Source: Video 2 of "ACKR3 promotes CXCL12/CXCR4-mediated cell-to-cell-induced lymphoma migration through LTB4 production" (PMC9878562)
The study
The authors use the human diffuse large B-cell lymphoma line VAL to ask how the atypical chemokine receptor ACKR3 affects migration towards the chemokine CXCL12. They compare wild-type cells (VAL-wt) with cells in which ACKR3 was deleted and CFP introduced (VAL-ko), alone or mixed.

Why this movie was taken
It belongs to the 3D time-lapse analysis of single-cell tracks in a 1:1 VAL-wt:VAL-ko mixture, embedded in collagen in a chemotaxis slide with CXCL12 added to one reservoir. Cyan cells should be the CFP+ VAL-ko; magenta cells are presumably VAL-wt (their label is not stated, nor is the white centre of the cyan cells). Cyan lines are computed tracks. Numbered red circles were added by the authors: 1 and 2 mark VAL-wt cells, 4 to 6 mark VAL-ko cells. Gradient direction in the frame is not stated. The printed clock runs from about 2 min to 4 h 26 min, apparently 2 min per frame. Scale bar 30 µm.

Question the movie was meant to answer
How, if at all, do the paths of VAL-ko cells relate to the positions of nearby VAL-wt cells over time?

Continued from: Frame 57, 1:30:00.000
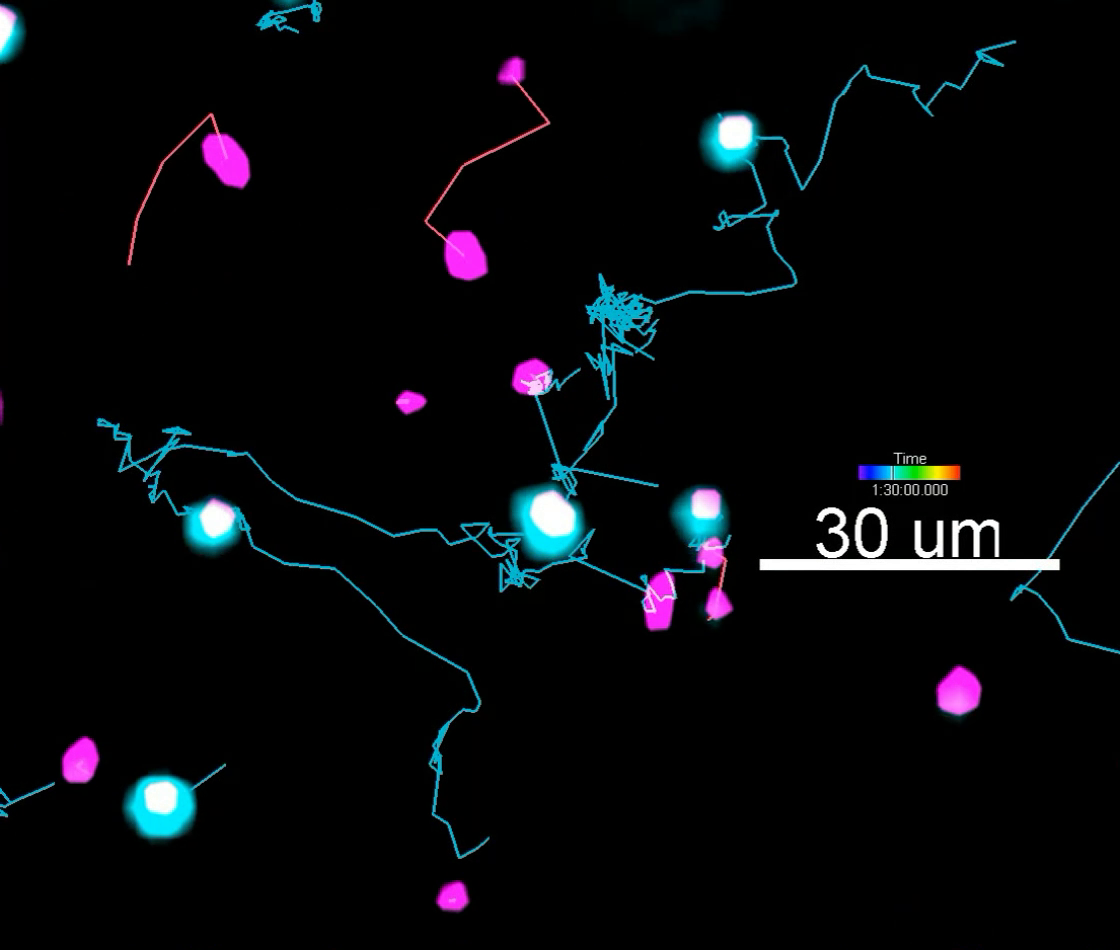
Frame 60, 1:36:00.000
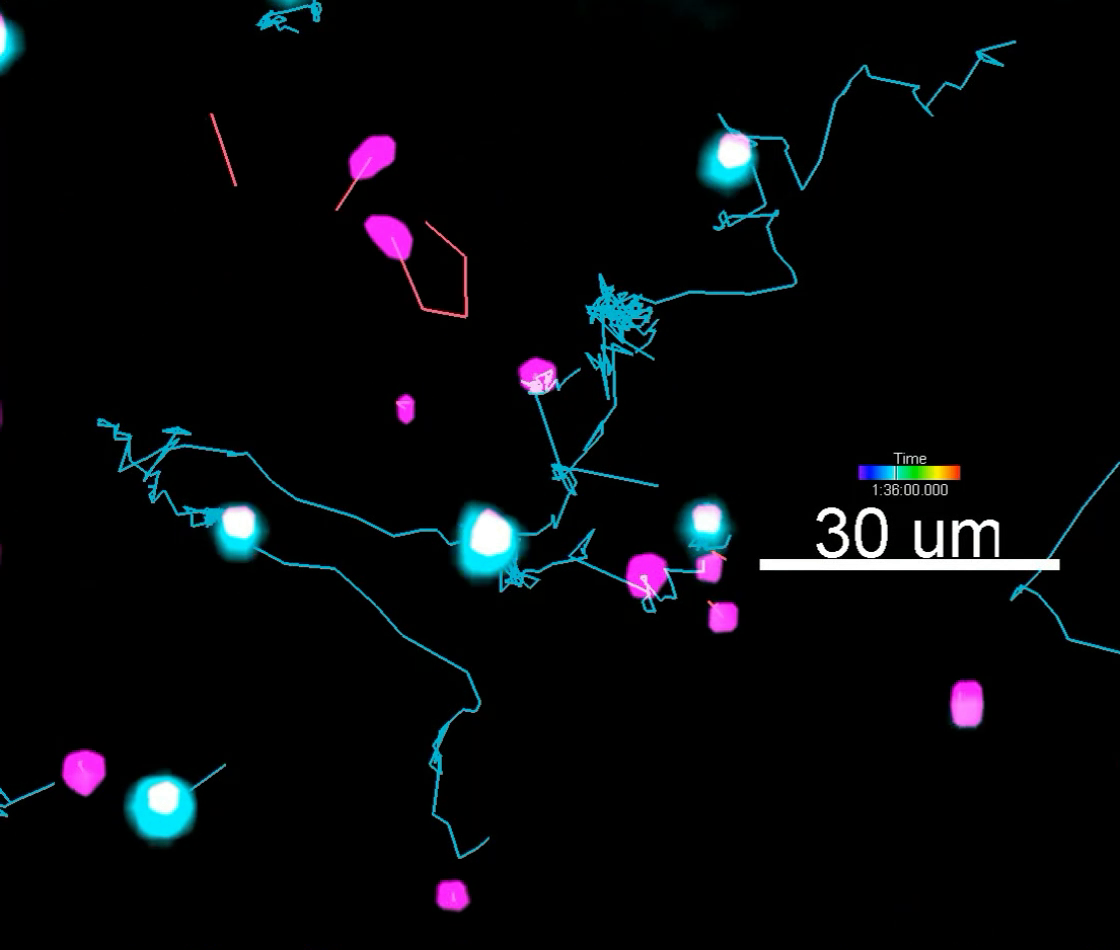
VAL-ko 5 shifts from a slow departure to a directed run that takes it away from VAL-wt cell 2. It barely moves until 1 h 32 min, then takes steps of about 2 and 4–5 µm, consistent with rebuilding a polarised actin front. The gap widens from about 15 to 17–18 µm while cell 2 stays put. VAL-ko 5 also turns away from the lower cluster, so the idea that it was trailing the VAL-wt cell that ran there is weakened further; the imposed gradient or spontaneous turning could steer it.

Another VAL-wt cell comes within about 9 µm of cell 2, then loops back in 4–8 µm steps. VAL-ko 5 does not follow, so a passing VAL-wt cell some 20 µm away is not sufficient to attract it.

VAL-ko 4 and 6 mostly shuffle by about 2 µm. In the lower cluster, an unnumbered VAL-ko cell stays about 5 µm from a small neighbour, with brief overlap in projection. This neighbour and another small one carry weak CFP that the running VAL-wt cells lack, so they may be dim VAL-ko cells, and their company is not secure evidence of retention by VAL-wt.

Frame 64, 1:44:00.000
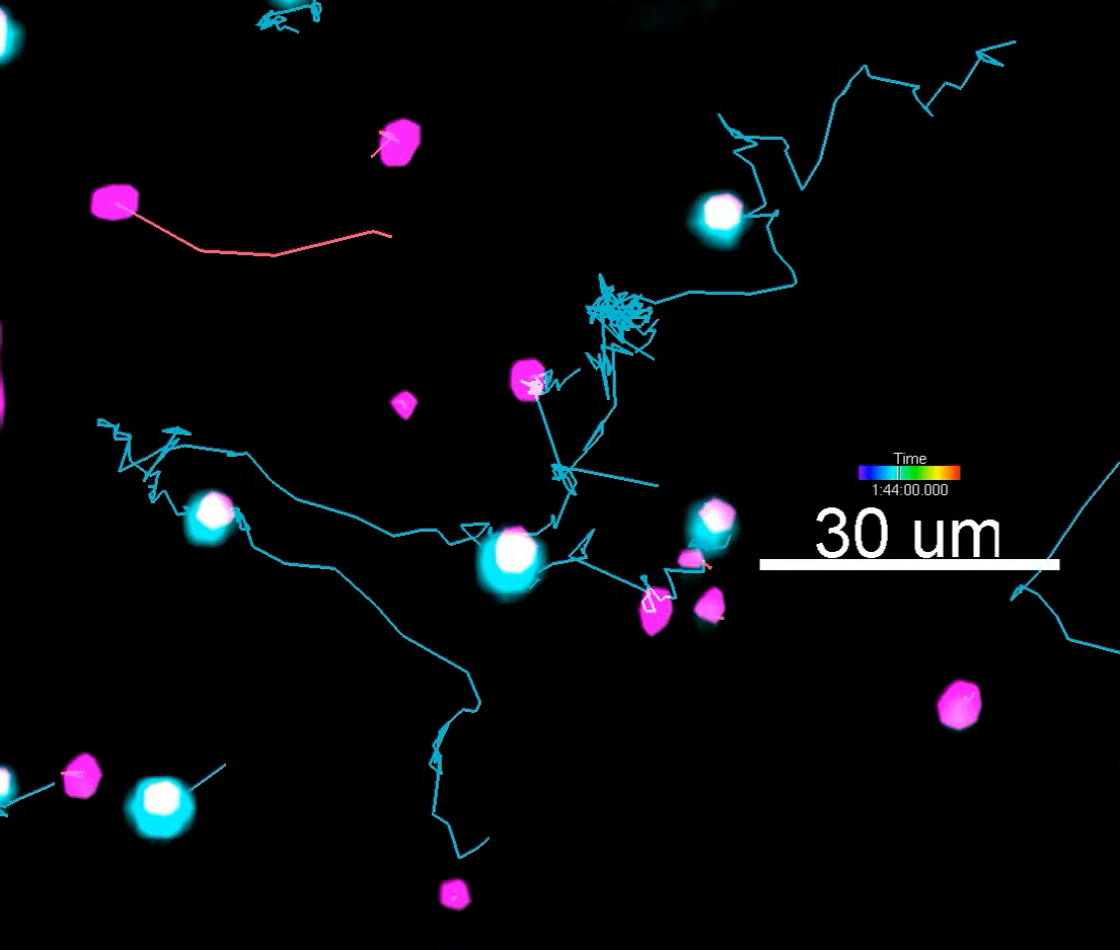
VAL-ko 6 makes a short run that brings it closer to VAL-wt cell 2, while VAL-ko 5's outward run stalls. VAL-ko 6 covers about 11 µm of winding path by 1 h 42 min, then slips slightly, cutting its gap to cell 2 from about 29 to 25 µm. Cell 2 barely moves, so VAL-ko 6 accounts for the approach. Attraction over several cell diameters could explain this, but so could the imposed gradient or a turn in amoeboid crawling.

VAL-ko 5 holds until 1 h 40 min, then turns back and moves about 3 µm toward the lower cluster. My reading of its turn away as evidence against attraction there was therefore premature. It remains about 18 µm from cell 2.

The looping VAL-wt cell runs about 26 µm between 1 h 38 and 1 h 44 min, unpursued. VAL-ko 4 makes only a late shift of about 3 µm. The unnumbered VAL-ko cell stays about 4–5 µm from its small, weakly CFP-positive neighbour; both barely travel, so immobility explains their company as well as a cue would.

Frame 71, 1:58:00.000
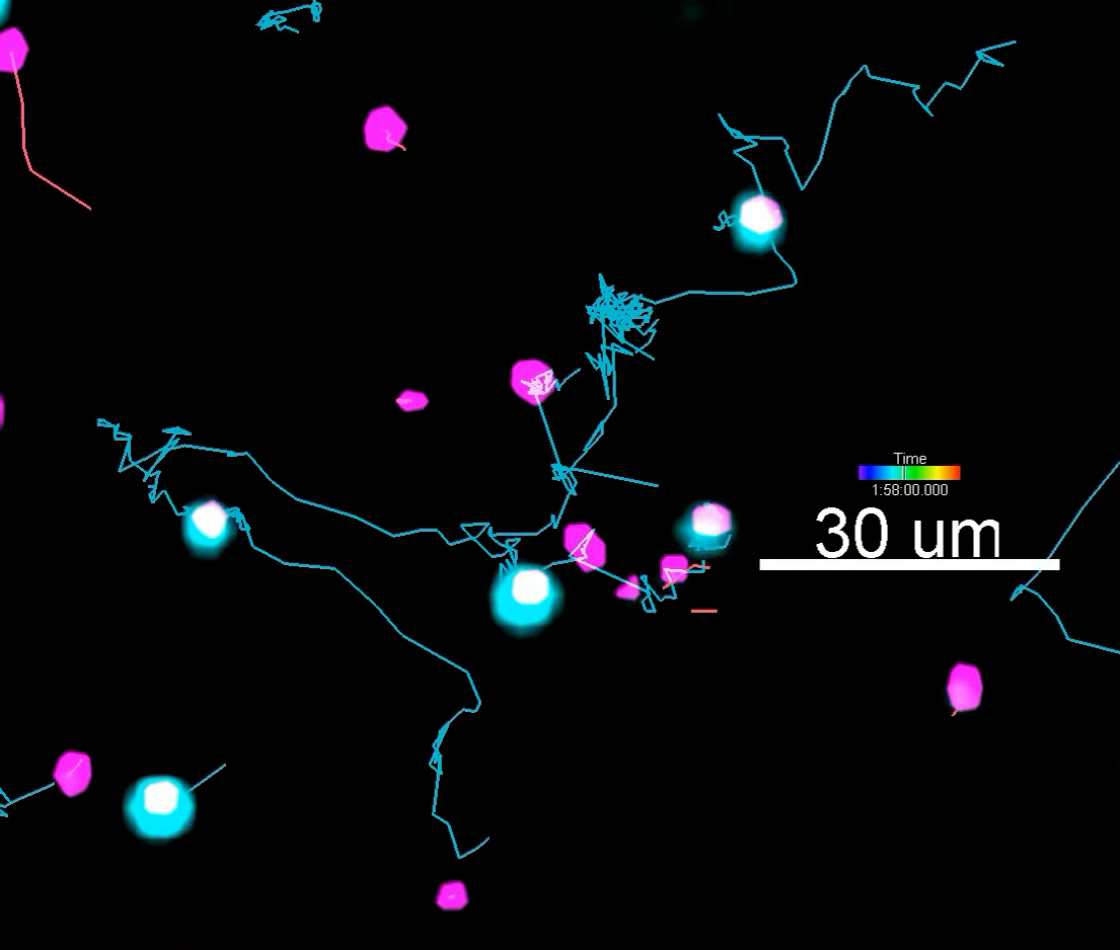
The fast VAL-wt cell that had joined the lower cluster makes a brief close approach to VAL-ko 5, and the VAL-wt cell does most of the approaching. The pair stay roughly 14–15 µm apart until 1 h 50 min. By 1 h 54 min the VAL-wt cell has elongated and crawled about 8 µm, its outline touching VAL-ko 5 in projection, while VAL-ko 5 moves only about 2–3 µm. They then separate to about 7–8 µm, so stable adhesion is unlikely. Two smaller, weakly CFP-positive cells also shift toward VAL-ko 5, though broken tracks leave their identities uncertain. Opposing movements within the group rule out simple stage drift; a shared local cue is possible, as is chance. VAL-ko 5 is now about 21–22 µm from VAL-wt cell 2.

VAL-ko 6 edges in to about 23 µm from cell 2 by 1 h 50 min, then moves about 4 µm away after 1 h 54 min, reopening the gap to roughly 28 µm. Its approach was not sustained, weakening the attraction reading.

VAL-ko 4 hardly moves. The fast looping VAL-wt cell turns and crawls off without being followed.

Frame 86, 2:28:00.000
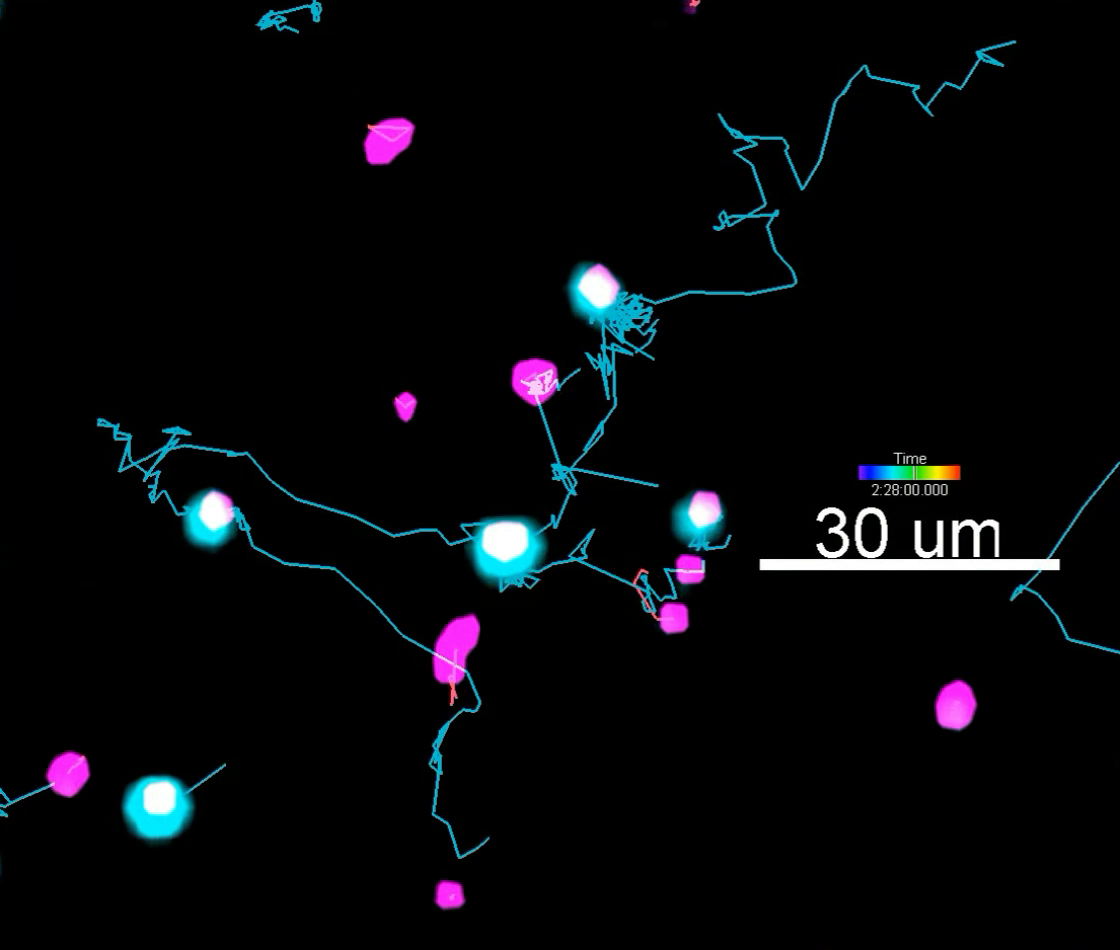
VAL-ko 6 makes its first sustained run to a VAL-wt cell, reopening the attraction reading I had called weakened. From about 2 h 02 min it travels roughly 29 µm along a curving path, fastest at about 2.5–3 µm/min between 2 h 12 and 2 h 18 min. Its gap to VAL-wt cell 2 shrinks from about 29 to 8 µm by 2 h 22 min, then reopens to 11 µm by 2 h 28 min as it reaches the dense tangle, so the tangle is probably its own stay. Cell 2 deforms but remains in place. A local cue from cell 2 fits, although a turn along the imposed gradient could also bring VAL-ko 6 here.

A VAL-wt cell appears to squeeze past VAL-ko 5, drawn out into a narrow waist across it at 2 h 12–2 h 14 min and emerging on the far side. VAL-ko 5 does not follow; after 2 h 22 min it moves about 5 µm the other way, to some 17 µm from cell 2. Close passage alone therefore does not recruit it. VAL-ko 4 barely moves.

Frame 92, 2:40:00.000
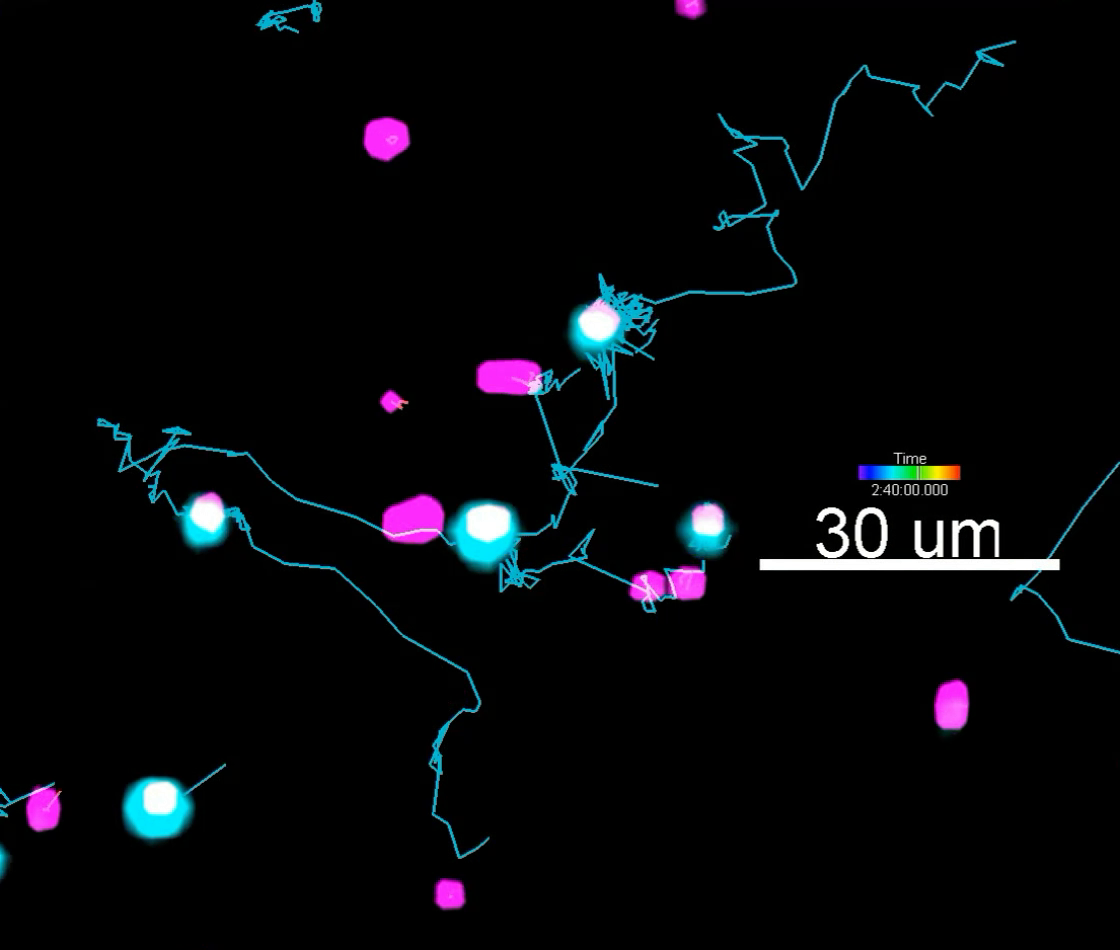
VAL-ko 5 now has a prolonged encounter with a fast VAL-wt cell, and for the first time the two shift together. The elongated VAL-wt cell below it probably jumps about 12 µm to its left flank by 2 h 30 min; identity is inferred. The pair overlap in projection from 2 h 32 to 2 h 38 min. VAL-ko 5 first slides 2–4 µm down, then between 2 h 34 and 2 h 36 min moves roughly 5 µm up and left as the VAL-wt cell also heads that way. The VAL-wt cell then crawls on, leaving them about 7 µm apart. Brief adhesion or a contact cue could couple them; pushing through shared matrix pores could too. A drawn track runs in the VAL-wt cell's direction, but whether VAL-ko 5 follows is not yet shown.

VAL-ko 6 shuffles within the dense tangle, 9–11 µm from VAL-wt cell 2, supporting the tangle as its own stay. It lingers without visible contact, which suits a short-range cue or a confining matrix pocket better than adhesion, although the label may not show the full extent of cell 2. Cell 2 elongates away from it by 2 h 40 min. VAL-ko 4 hardly moves.

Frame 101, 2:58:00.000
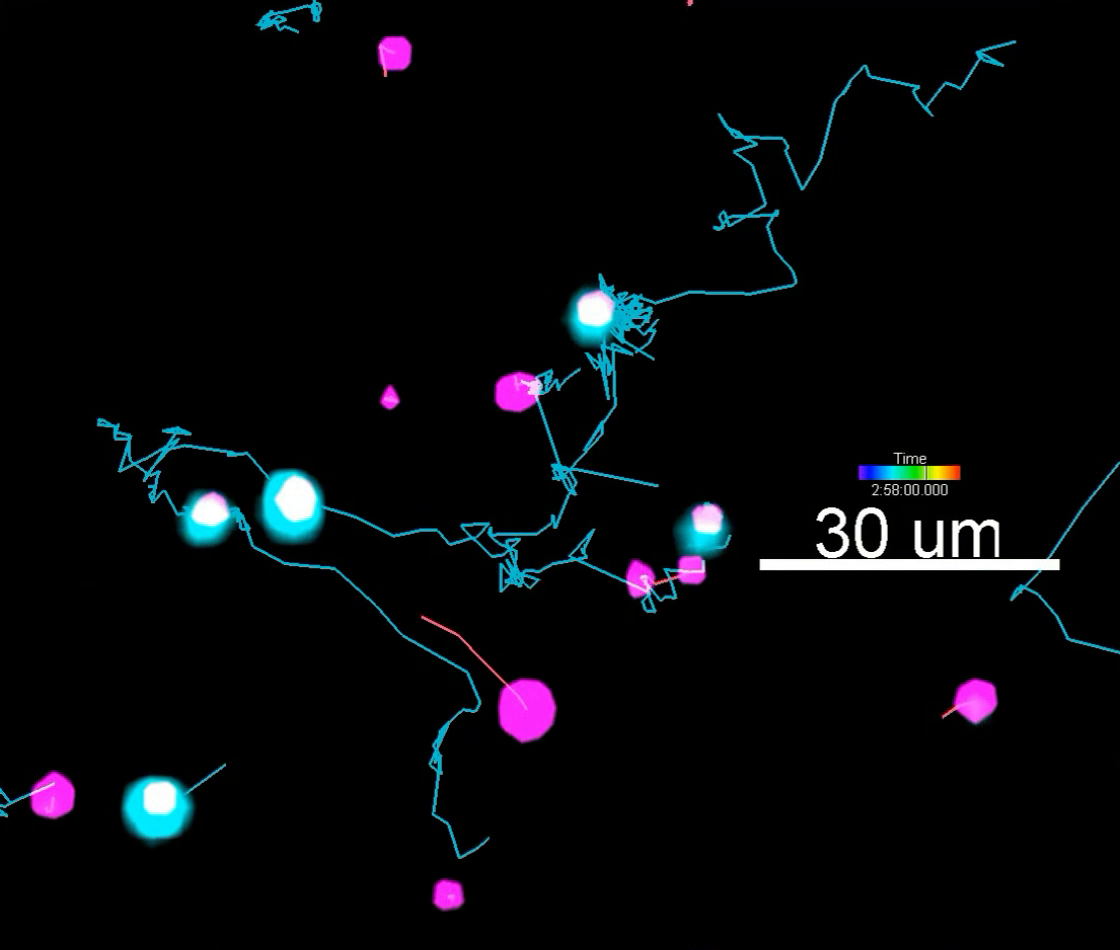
VAL-ko 5 first trails its VAL-wt partner, then the two run in different directions, so continuous pursuit of that cell is not supported. By 2 h 46 min the VAL-wt cell has turned downward alongside VAL-ko 5, about 5 µm away. It crawls off some 20 µm by 2 h 58 min, pinching at the waist at 2 h 52 min, probably in a narrow matrix pore, before rounding up. By 2 h 50 min VAL-ko 5 occupies roughly the spot its partner left. It then speeds up to about 2 µm/min and continues the other way, ending some 31 µm from its partner. A residual trail, an opened collagen channel or the imposed gradient could guide it. VAL-ko 5 is now about 25 µm from VAL-wt cell 2 but only 9 µm from the nearly stationary VAL-ko 4, so its run also ends near a cell lacking ACKR3.

VAL-ko 6 shuffles 8–12 µm from VAL-wt cell 2, which rounds up in place, and this pairing still fits local retention near a slow VAL-wt cell. Another VAL-ko cell stays about 4–5 µm from small, weakly CFP-positive neighbours; their genotype is uncertain, so that pairing says less.

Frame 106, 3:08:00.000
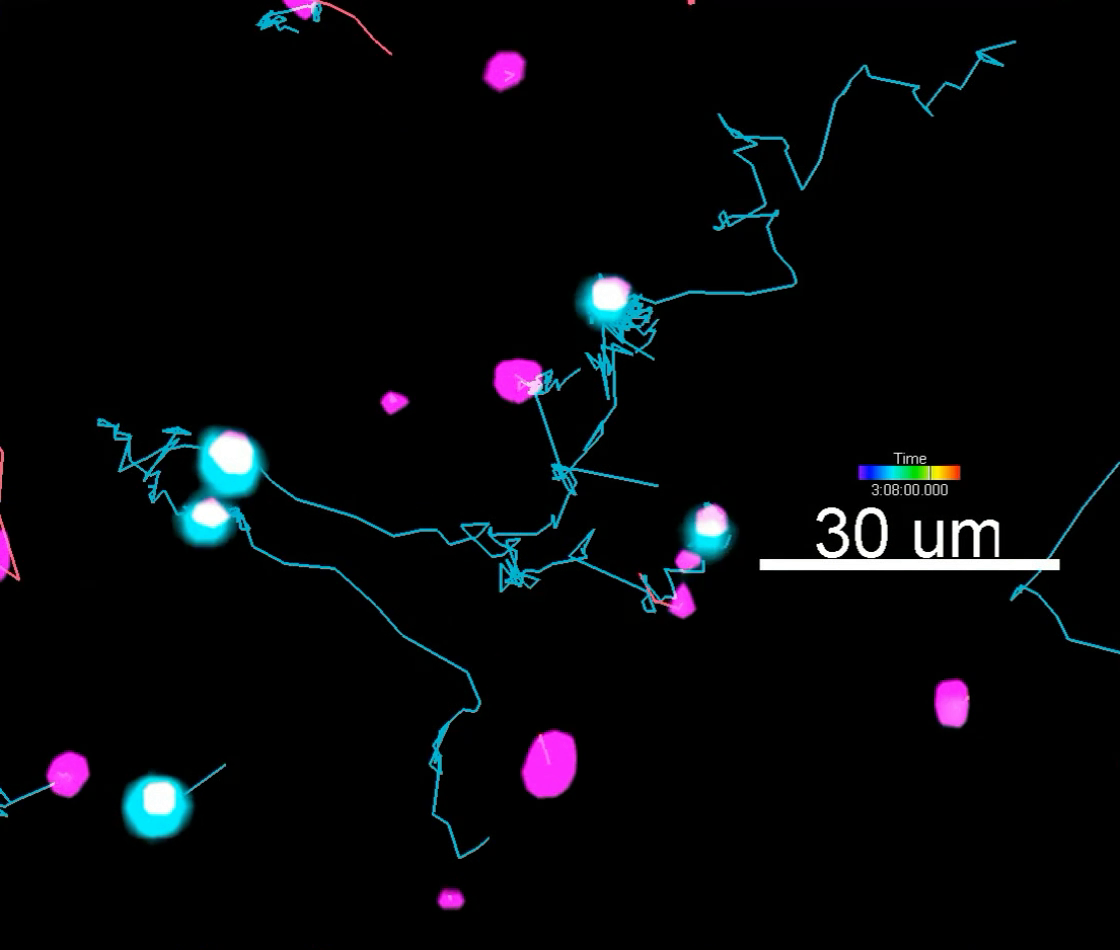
VAL-ko 5 finishes its run beside VAL-ko 4 and then stalls, so the two cells lacking ACKR3 become neighbours. It advances about 9 µm by 3 h 04 min at roughly 1.5 µm/min and arcs over VAL-ko 4, which stays in place. Their outlines touch in projection from about 3 h, and VAL-ko 5 then slips back 1–2 µm and stays about 6 µm away, centre to centre. Contact or adhesion between VAL-ko cells could hold it, as could a pause in amoeboid crawling. No VAL-wt cell is visible within about 15 µm, so stopping here does not need a VAL-wt neighbour at that moment. Both cells have reached the region near VAL-wt cell 1's early position, so a residual cue, like the imposed gradient, remains possible.

Its former VAL-wt partner drifts further off, widening their gap from 31 to about 44 µm.

VAL-ko 6 still shuffles in the tangle, 10–13 µm from VAL-wt cell 2, which briefly elongates and then rounds. This prolonged stay without contact still fits local retention.

